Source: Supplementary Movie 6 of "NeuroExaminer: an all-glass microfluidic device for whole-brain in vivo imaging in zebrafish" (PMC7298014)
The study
The authors build a glass microfluidic chip that holds a living zebrafish larva upright without agarose, and test it with light-sheet microscopy. There are two versions: open (a recess above the head) and closed (glass above the head).

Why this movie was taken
It is part of the imaging test of the closed version. One 6-day-old Tg(elavl3:H2B-GCaMP6s) larva in the crystal (pigment-reduced) background, briefly treated with mivacurium before loading; no stimulus is described. Neurons carry a calcium sensor in their nuclei (grey, brighter when calcium rises). The 21 panels are optical sections of the same brain at the same time, 10 µm apart, labelled 0 µm (most dorsal, top left) to 200 µm (most ventral, bottom right). The light sheet is about 10 µm thick; images from two mirrors are fused. One volume every 3.48 s, 175 frames, about 10 min; clock in min:s.ms at lower right. Each section is about 735 µm wide; no scale bar.

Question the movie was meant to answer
What neuronal calcium signal and image quality are obtained at each depth of the brain in the closed chip, and how do they behave over time?

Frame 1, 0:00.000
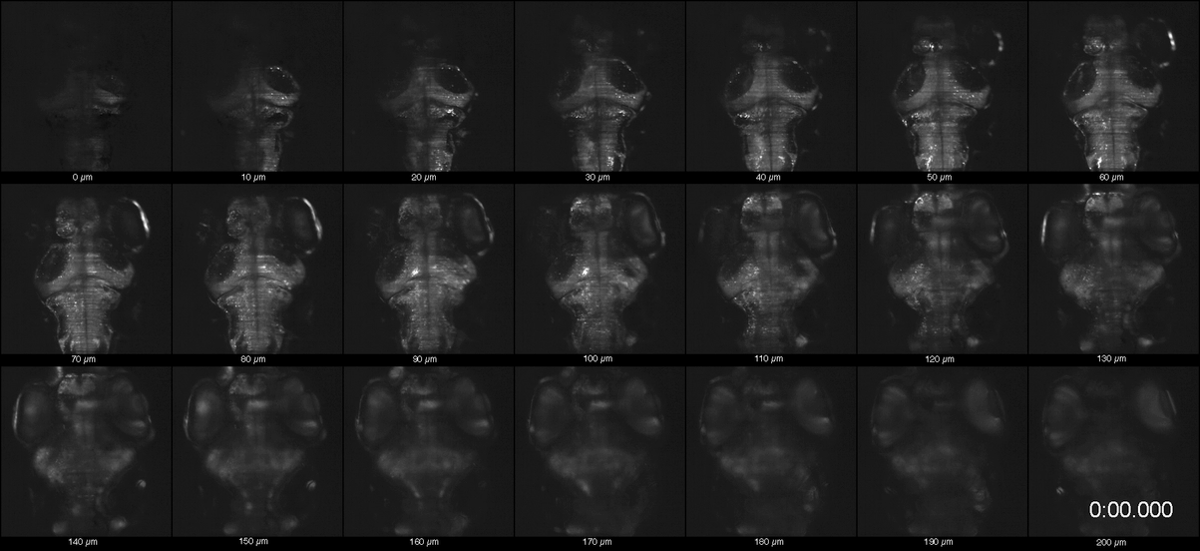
This is the brain of a 6-day-old zebrafish larva, head toward the top of each panel. The forebrain lies between the eyes, followed by the midbrain with its optic tectum, then the cerebellum and hindbrain. When neurons fire, calcium enters the cell and rises in the nucleus, where H2B-GCaMP6s brightens. This nuclear signal is slow, so sampling every 3.48 s should follow bursts and sustained population activity but not single spikes. Mivacurium blocks acetylcholine receptors at the neuromuscular junction, limiting movement while central circuits should keep working. With no stimulus described, the movie will probe ongoing activity and how well it can be read at each depth.

At this moment, neurons are labelled from tectum to hindbrain. The tectal neuropil forms dark ovals because it holds mostly axons and dendrites, with cell-body layers bordering it. The two sides enter the sections at different depths, so the larva is probably rolled slightly. Bright nuclei dot the cerebellum and hindbrain, and a compact group beside the midline stands out at 90–100 µm; one frame cannot separate high calcium from strong expression. Below about 120 µm, nuclei blur into regional glow, probably through scattering in tissue, so dimness there does not mean silent neurons.

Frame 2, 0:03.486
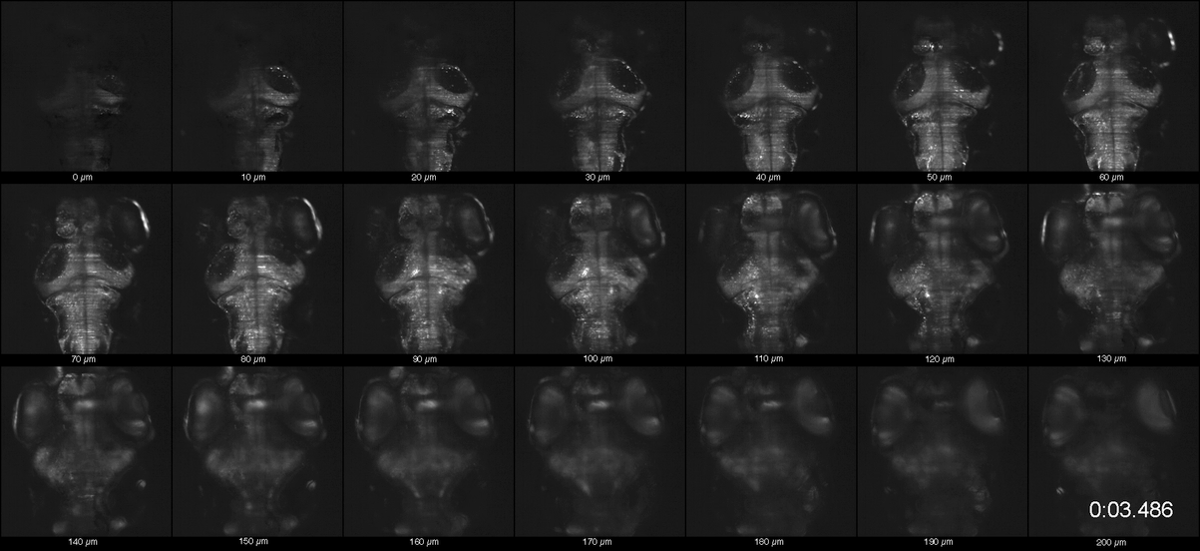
Neurons across the hindbrain and midbrain raise their calcium together within one volume, so this is a shared bout of activity rather than a few groups switching on. At 80 µm more than half of the labelled hindbrain and midbrain tissue brightens clearly. The rise is strongest in caudal hindbrain neurons around the midline at 60–100 µm, and also strong in the anterior hindbrain on the higher-lying side at 80–90 µm and in a patch on the lower-lying side at 110–120 µm. The tissue outline stays in place, so calcium explains this better than cells moving into the section. Premotor circuits, which can run while the muscles are blocked, are a reasonable guess, but cell identity cannot be read here.

Between the eyes, a midline band at about 140–170 µm joins in, possibly preoptic neurons; it is blurred, so regional activity is detectable where single nuclei are not. Both retinas brighten in the same volume, as expected if the scanning light reaches the eyes, so light onset may have triggered the bout. The compact group beside the midline in the caudal midbrain at 90–100 µm, already bright, does not join, leaving its cause open.

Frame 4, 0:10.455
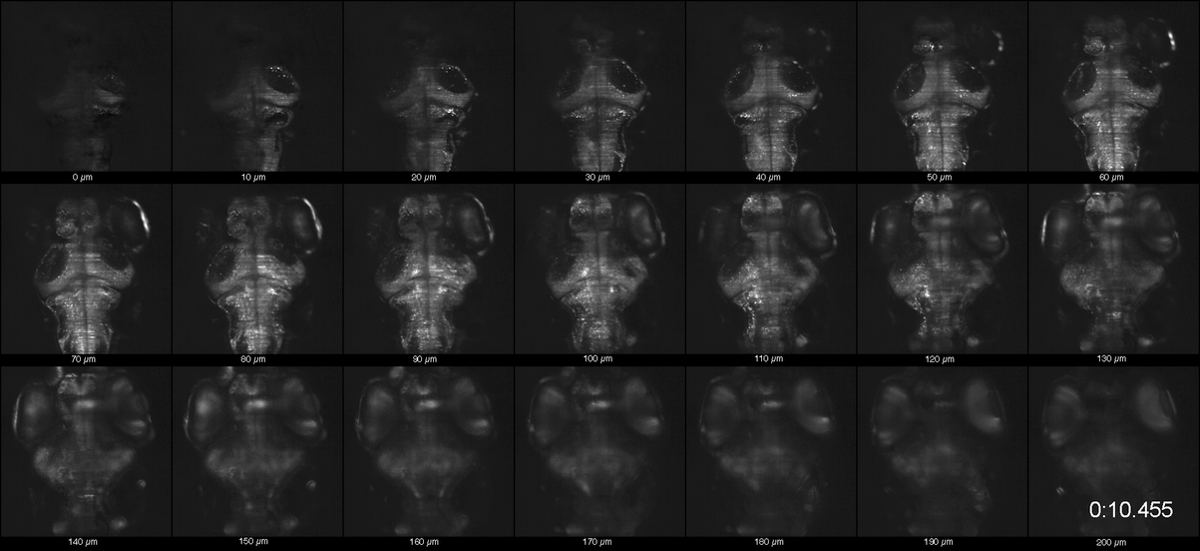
The shared bout keeps building and then levels off. Over these two volumes calcium rises further in the hindbrain, mainly around the midline and in the anterior hindbrain at 60–90 µm, and more modestly in the midbrain. Caudal midline neurons reach their highest signal at about 0:07 and hold it at 0:10, as does the patch on the lower-lying side at 110–120 µm. Little tissue dims, so activity is being added rather than passed from one group to another. Nuclear calcium and GCaMP6s both respond slowly, so the continued rise could reflect ongoing firing or the sensor still catching up with an earlier burst.

The midline band between the eyes follows the same course: it peaks at 0:07 and at 0:10 is still brighter than at 0:03, so the deep group and the hindbrain are apparently driven together. The retinas also go on brightening, which keeps light onset possible as the trigger. The compact caudal midbrain group is the exception. It fades by a few percent while its neighbours rise, a change too small to tell a falling calcium level from bleaching.

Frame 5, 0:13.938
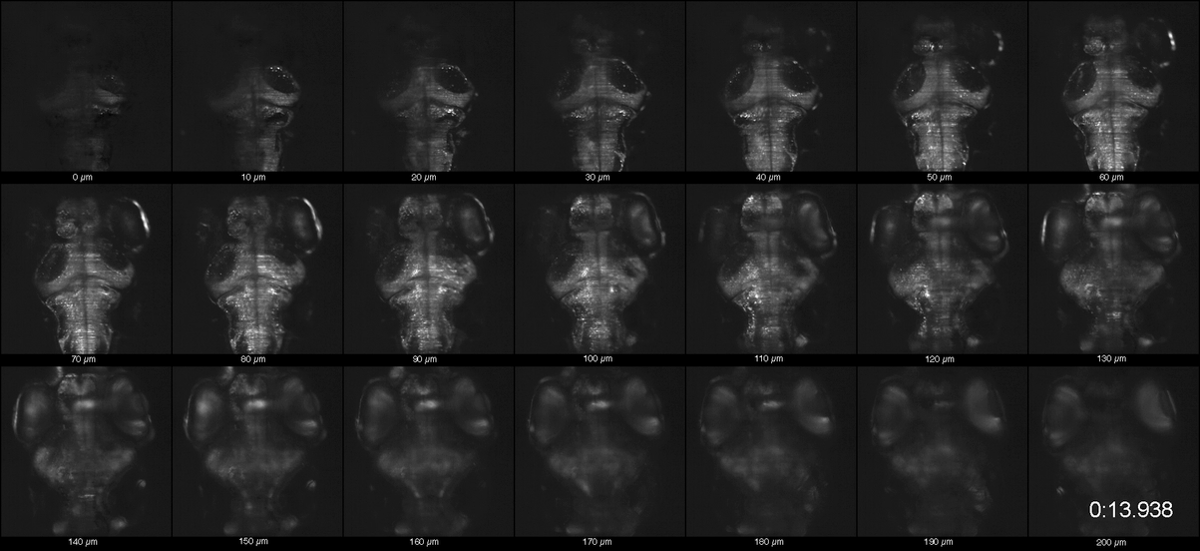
The hindbrain and midbrain hold the bout at a plateau: over this volume hardly any of their tissue brightens or dims. The patch on the lower-lying side at 110–120 µm is still bright about 10 s after it appeared, and many of the same nuclei can be followed. Continued firing would keep calcium high, but slow nuclear clearance could also stretch an earlier burst; a related nuclear sensor, GCaMP3 with a localization signal, was about twice as slow as its cytoplasmic form [PMC4244806].

One forebrain group acts on its own. A small cluster in the rostral telencephalon, on the lower-lying side at 110–120 µm, brightens sharply within this volume, well after the hindbrain rise and without a matching change elsewhere. Forebrain neurons therefore probably follow their own timing, although a delayed response to the bout or to the light is possible. The tissue outline stays in place, so the larva is steady enough to compare the same cells between volumes. Below about 130 µm the regional glow changes little, which does not exclude activity in single cells there.

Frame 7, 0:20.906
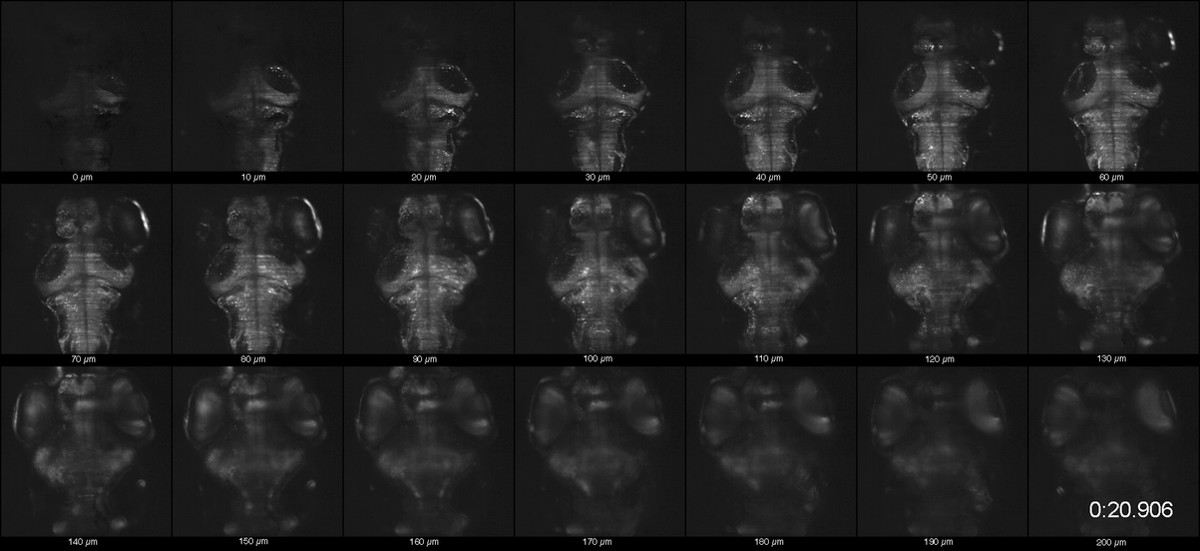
Hindbrain and midbrain neurons now lower their calcium together over two volumes, ending the shared bout. The caudal midline, the anterior hindbrain at 80 µm and the patch on the lower-lying side at 110–120 µm lose most of what they had gained since 0:03, and the compact caudal midbrain group at 90 µm keeps dimming. The outline of the brain stays in place and the bright eye margin barely changes, so movement, weaker illumination or bleaching explains the drop poorly.

Firing has probably fallen across these groups, leaving nuclear calcium to clear over seconds. A signal that held for about 10 s before fading fits prolonged or repeated firing better than one initial burst, though the slow sensor keeps this uncertain.

At depth, the band between the eyes weakens at 150–160 µm and the small midline hindbrain band at 140 µm fades, so regional changes remain readable there. The retinas do not fall with them: they stay as bright as at any time so far. The end of the bout is therefore not simply the eyes ceasing to respond; a brief reaction to light onset and a spontaneous bout both remain possible.

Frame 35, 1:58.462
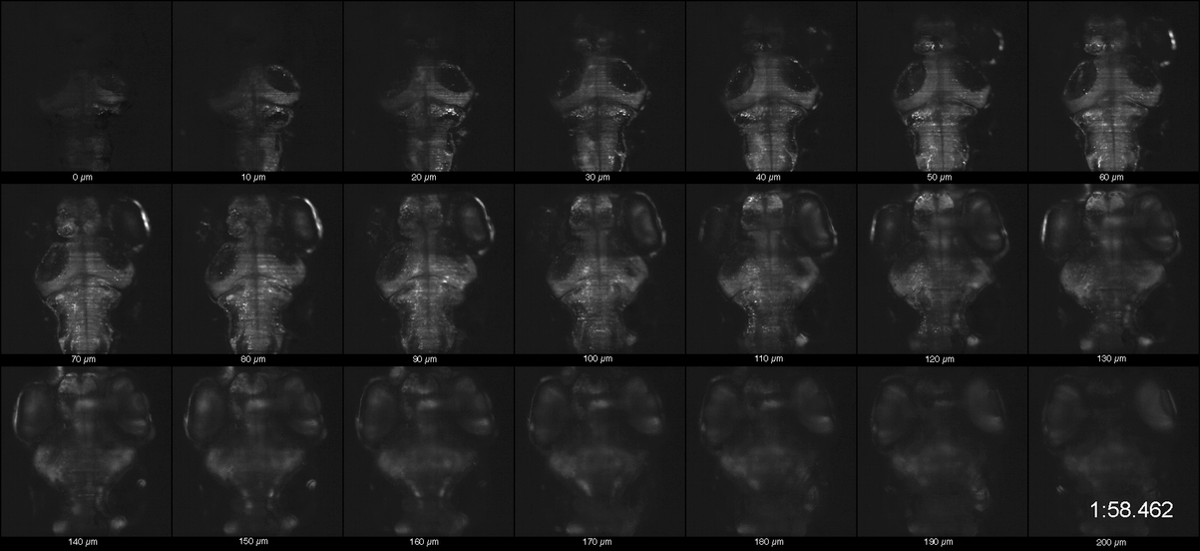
Hindbrain and midbrain neurons fire in recurring shared bouts, so the early high-activity state was not a one-off. Three more began at about 0:38, 1:10 and 1:44, some 31–35 s apart, and the one at 1:10 stayed high for nearly 20 s. Each recruits much the same places: the caudal midline at 70–90 µm, the patch on the lower-lying side at 110–120 µm, the anterior hindbrain on the other side at 80–90 µm, and the band between the eyes at 150–160 µm. A fast rise and a fade over about 14 s, as in the 1:44 bout, suit a burst followed by slow nuclear calcium and sensor decay. By 1:58 most groups are dim again.

Repetition in steady light makes light onset alone an inadequate explanation; spontaneous, probably premotor, bouts fit better, and the shared timing suggests coupling or common input.

Beneath the bouts, the resting signal of the midbrain and retinas sinks steadily, through bleaching, falling calcium or both. A spot in the deep hindbrain on the higher-lying side, at 150 µm, goes the other way: from about 1:13 it climbs smoothly, to 1.6 times its early brightness, and does not follow the bouts.

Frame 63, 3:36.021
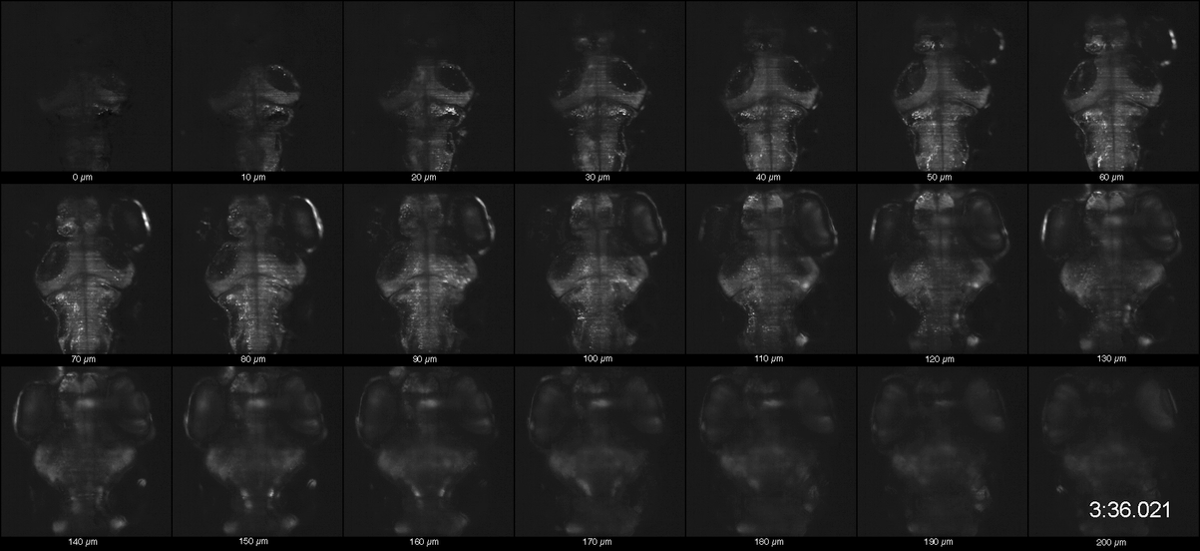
Shared bouts continue and come faster, while some groups follow separate time courses. Four bouts began at about 2:05, 2:30, 2:51 and 3:15, now 20–25 s apart, each involving the hindbrain and the band between the eyes; the one at 2:51 was the weakest. After the last, caudal midline neurons at 80 µm and the band fade again by 3:36.

Nuclei in the caudolateral midbrain of the higher-lying side, at 90 µm, behave differently. They rise from about 3:15, go on rising while the hindbrain fades, peak near 3:33 and still hold raised calcium at 3:36. They may be recruited late by the bout, or be active independently.

Hindbrain nuclei on both sides at 80 µm keep more of their signal than the midline does. Repeated firing or slower calcium clearance in those cells could produce this.

Paired deep hindbrain spots at 150–160 µm are now clear: the one on the higher-lying side is 2.3 times its early brightness at 150 µm, and its partner, rising since about 2:09, 1.7 times. Both climb smoothly through the bouts, so they report something other than the shared rhythm. Only their regional signal is resolved.

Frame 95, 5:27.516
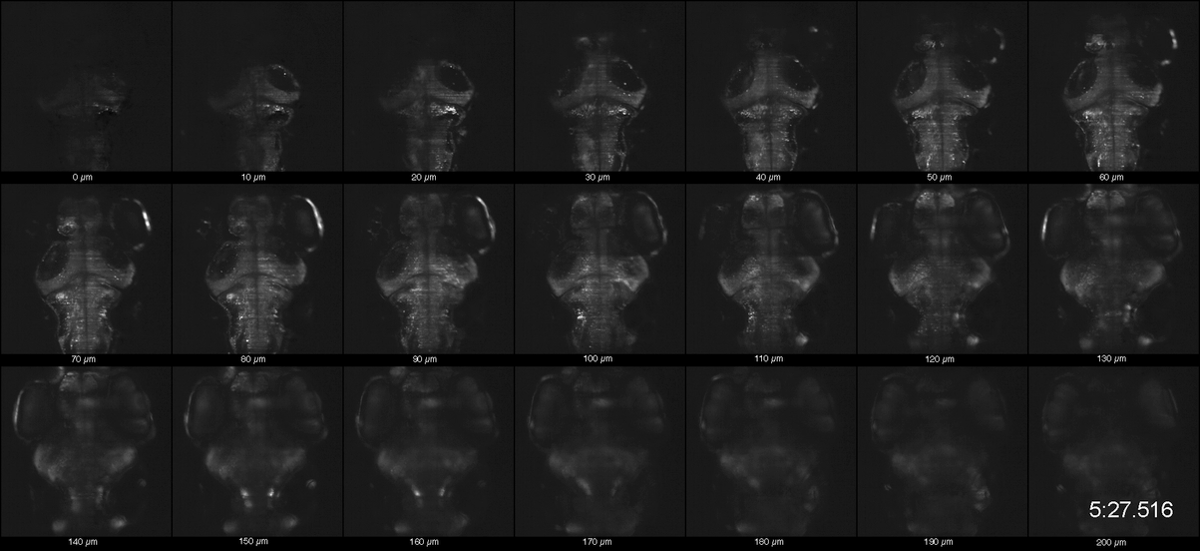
The shared bouts die out. The last full one ran from about 3:40 to 3:46; weaker ones followed near 4:07, 4:35 and 4:49, and the hindbrain is quiet by 5:27. Since the bouts stop in the hindbrain and in the band between the eyes at about the same time, the input or coupling that synchronized them has probably weakened. The band is also dimmer than at 3:36, and the forebrain has lost signal at 80–110 µm.

Other groups gain calcium instead. A compact hindbrain group on the lower-lying side at 100 µm, which earlier rose and fell with the bouts, now climbs without returning to its old resting level and is the brightest feature there. Lateral nuclei on the higher-lying side at 40 µm and 70 µm also brighten slowly. The paired deep spots at 150–160 µm keep climbing to two or more times their early brightness, so expression that is simply strong and constant cannot account for them. Bleaching or weaker illumination would not spare these groups. Tonic firing could load their nuclei with calcium, and so could slower calcium clearance. The cells in the deep spots remain unresolved, but localized signals evidently still reach the camera from this depth.

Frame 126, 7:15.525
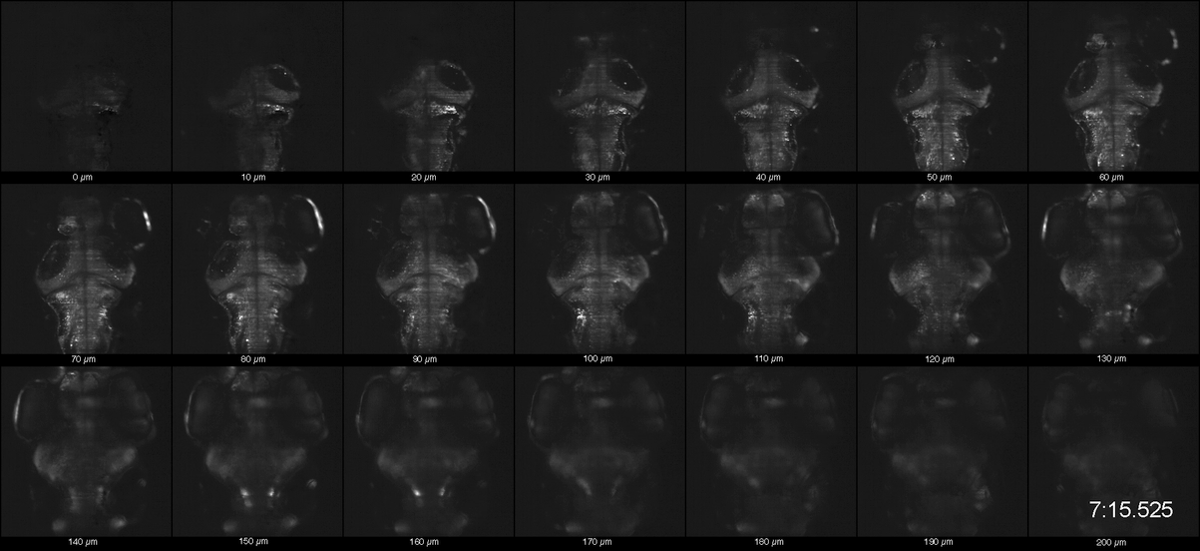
Hindbrain neurons on both sides slowly accumulate calcium while the shared bouts stay almost silent. Lateral rows at 60–90 µm brighten smoothly on both sides, as does a lateral row on the higher-lying side at 40 µm, and the compact group on the lower-lying side at 100–110 µm goes on climbing. A creeping rise over a minute or more, without steps or fades, differs from the earlier bouts. It could reflect increasing tonic firing or nuclei clearing calcium less well, and the movie cannot separate these.

Only one brief event interrupts it: near 7:05 the anterior hindbrain on the higher-lying side brightens together with a faint rise elsewhere in the hindbrain, at about a third of the strength of an early bout. Forebrain signal keeps sinking slowly. The anterolateral cluster at 80 µm is unchanged. The larva has crept toward the head end by about 10 µm since the start, but such a slow shift cannot raise both sides of the hindbrain in so many sections at once.

The paired deep spots now diverge: on the higher-lying side the signal has levelled off, while its partner is still rising at 160 µm. The band between the eyes remains weak.

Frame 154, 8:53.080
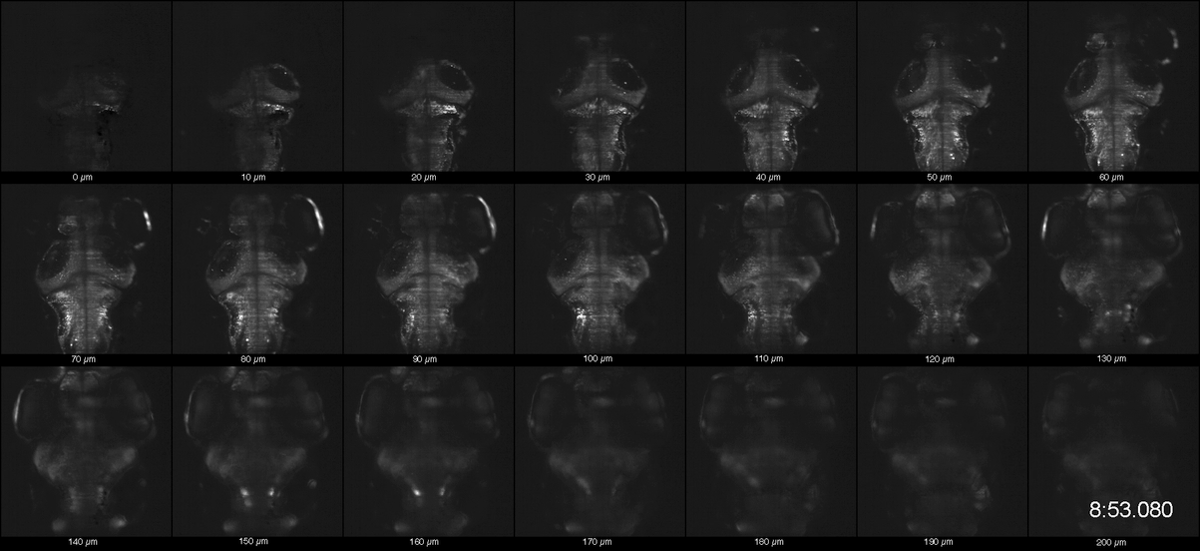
The slow calcium rise spreads through the hindbrain on both sides. The lateral rows at 70–80 µm climb steadily rather than switching on, the lateral row on the higher-lying side at 40 µm is far brighter than at 7:15, and neurons between the rows are beginning to gain signal. Nearly half of the hindbrain tissue at 40–100 µm has brightened clearly over this interval, while most of the midbrain and the forebrain have not. Both sides rise together, so this is not the activity of one motor side. A smooth increase in so many cells could be sustained firing, but it could equally be a growing failure to clear calcium; recurrent bursts fit it poorly.

Small transients still appear on top of the rise, in the anterior hindbrain of the higher-lying side near 7:50, 8:22 and 8:39, so fast signalling has not disappeared. No strong shared bout occurs.

The compact group at 100–110 µm brightens further. The paired deep spots at 150–160 µm have reached a plateau well above their early level, and the band between the eyes stays weak. Hindbrain changes can still be followed after nearly nine minutes, but below about 120 µm mostly as regional signal.

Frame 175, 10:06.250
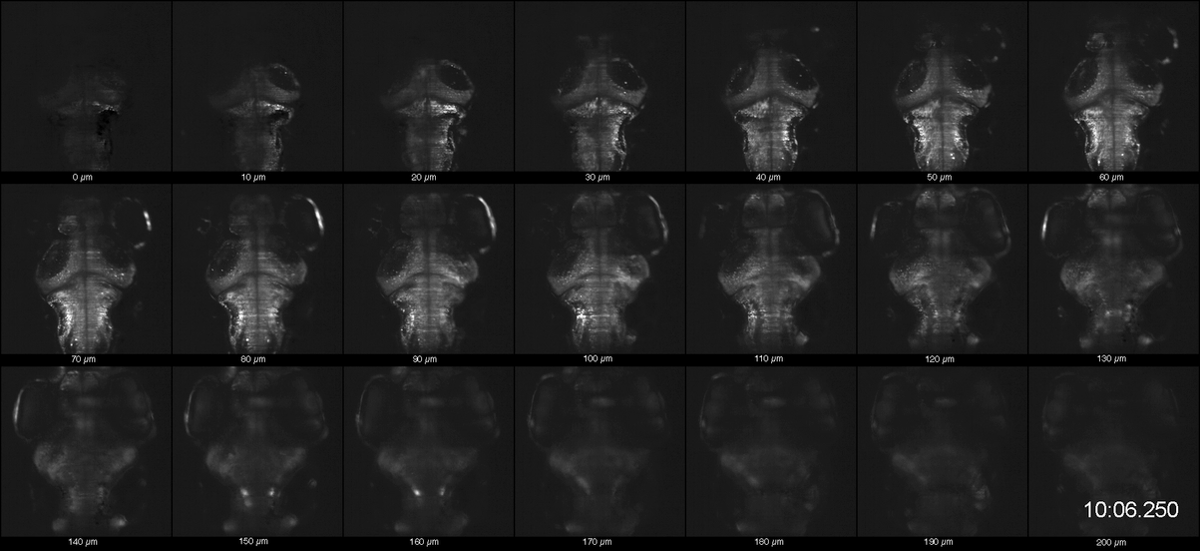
The hindbrain ends the recording with a broad, accelerating rise in calcium, the largest sustained change in the movie. From 8:53 the signal grows across nearly the whole hindbrain at 40–100 µm, including the midline between the lateral rows, and reaches the cerebellum and much of the midbrain. Averaged over the hindbrain at 60–100 µm it gains about 40% above background. The rows at 70–80 µm and the compact group at 100–110 µm are at or near their brightest; the rows stand out less at 80 µm because their surroundings have caught up.

This rise is smooth and comes without a shared bout. Rising tonic activity is possible, but gradual recruitment of most neurons also fits calcium overload under stress, such as low oxygen or light load; hypoxia loads mouse cortical neurons with calcium [PMC3699608]. The movie reports neither oxygen nor health. The forebrain, the band between the eyes and the deep spots do not join in, so brighter illumination is unlikely. The brain has crept some 12 µm headward and about half a section in depth, too little to brighten so many sections at once.

Neurons in the closed chip can be followed as nuclei or small groups to about 120 µm, and mostly as regional signal below. Near 200 µm the faint glow says little about whether neurons are active.

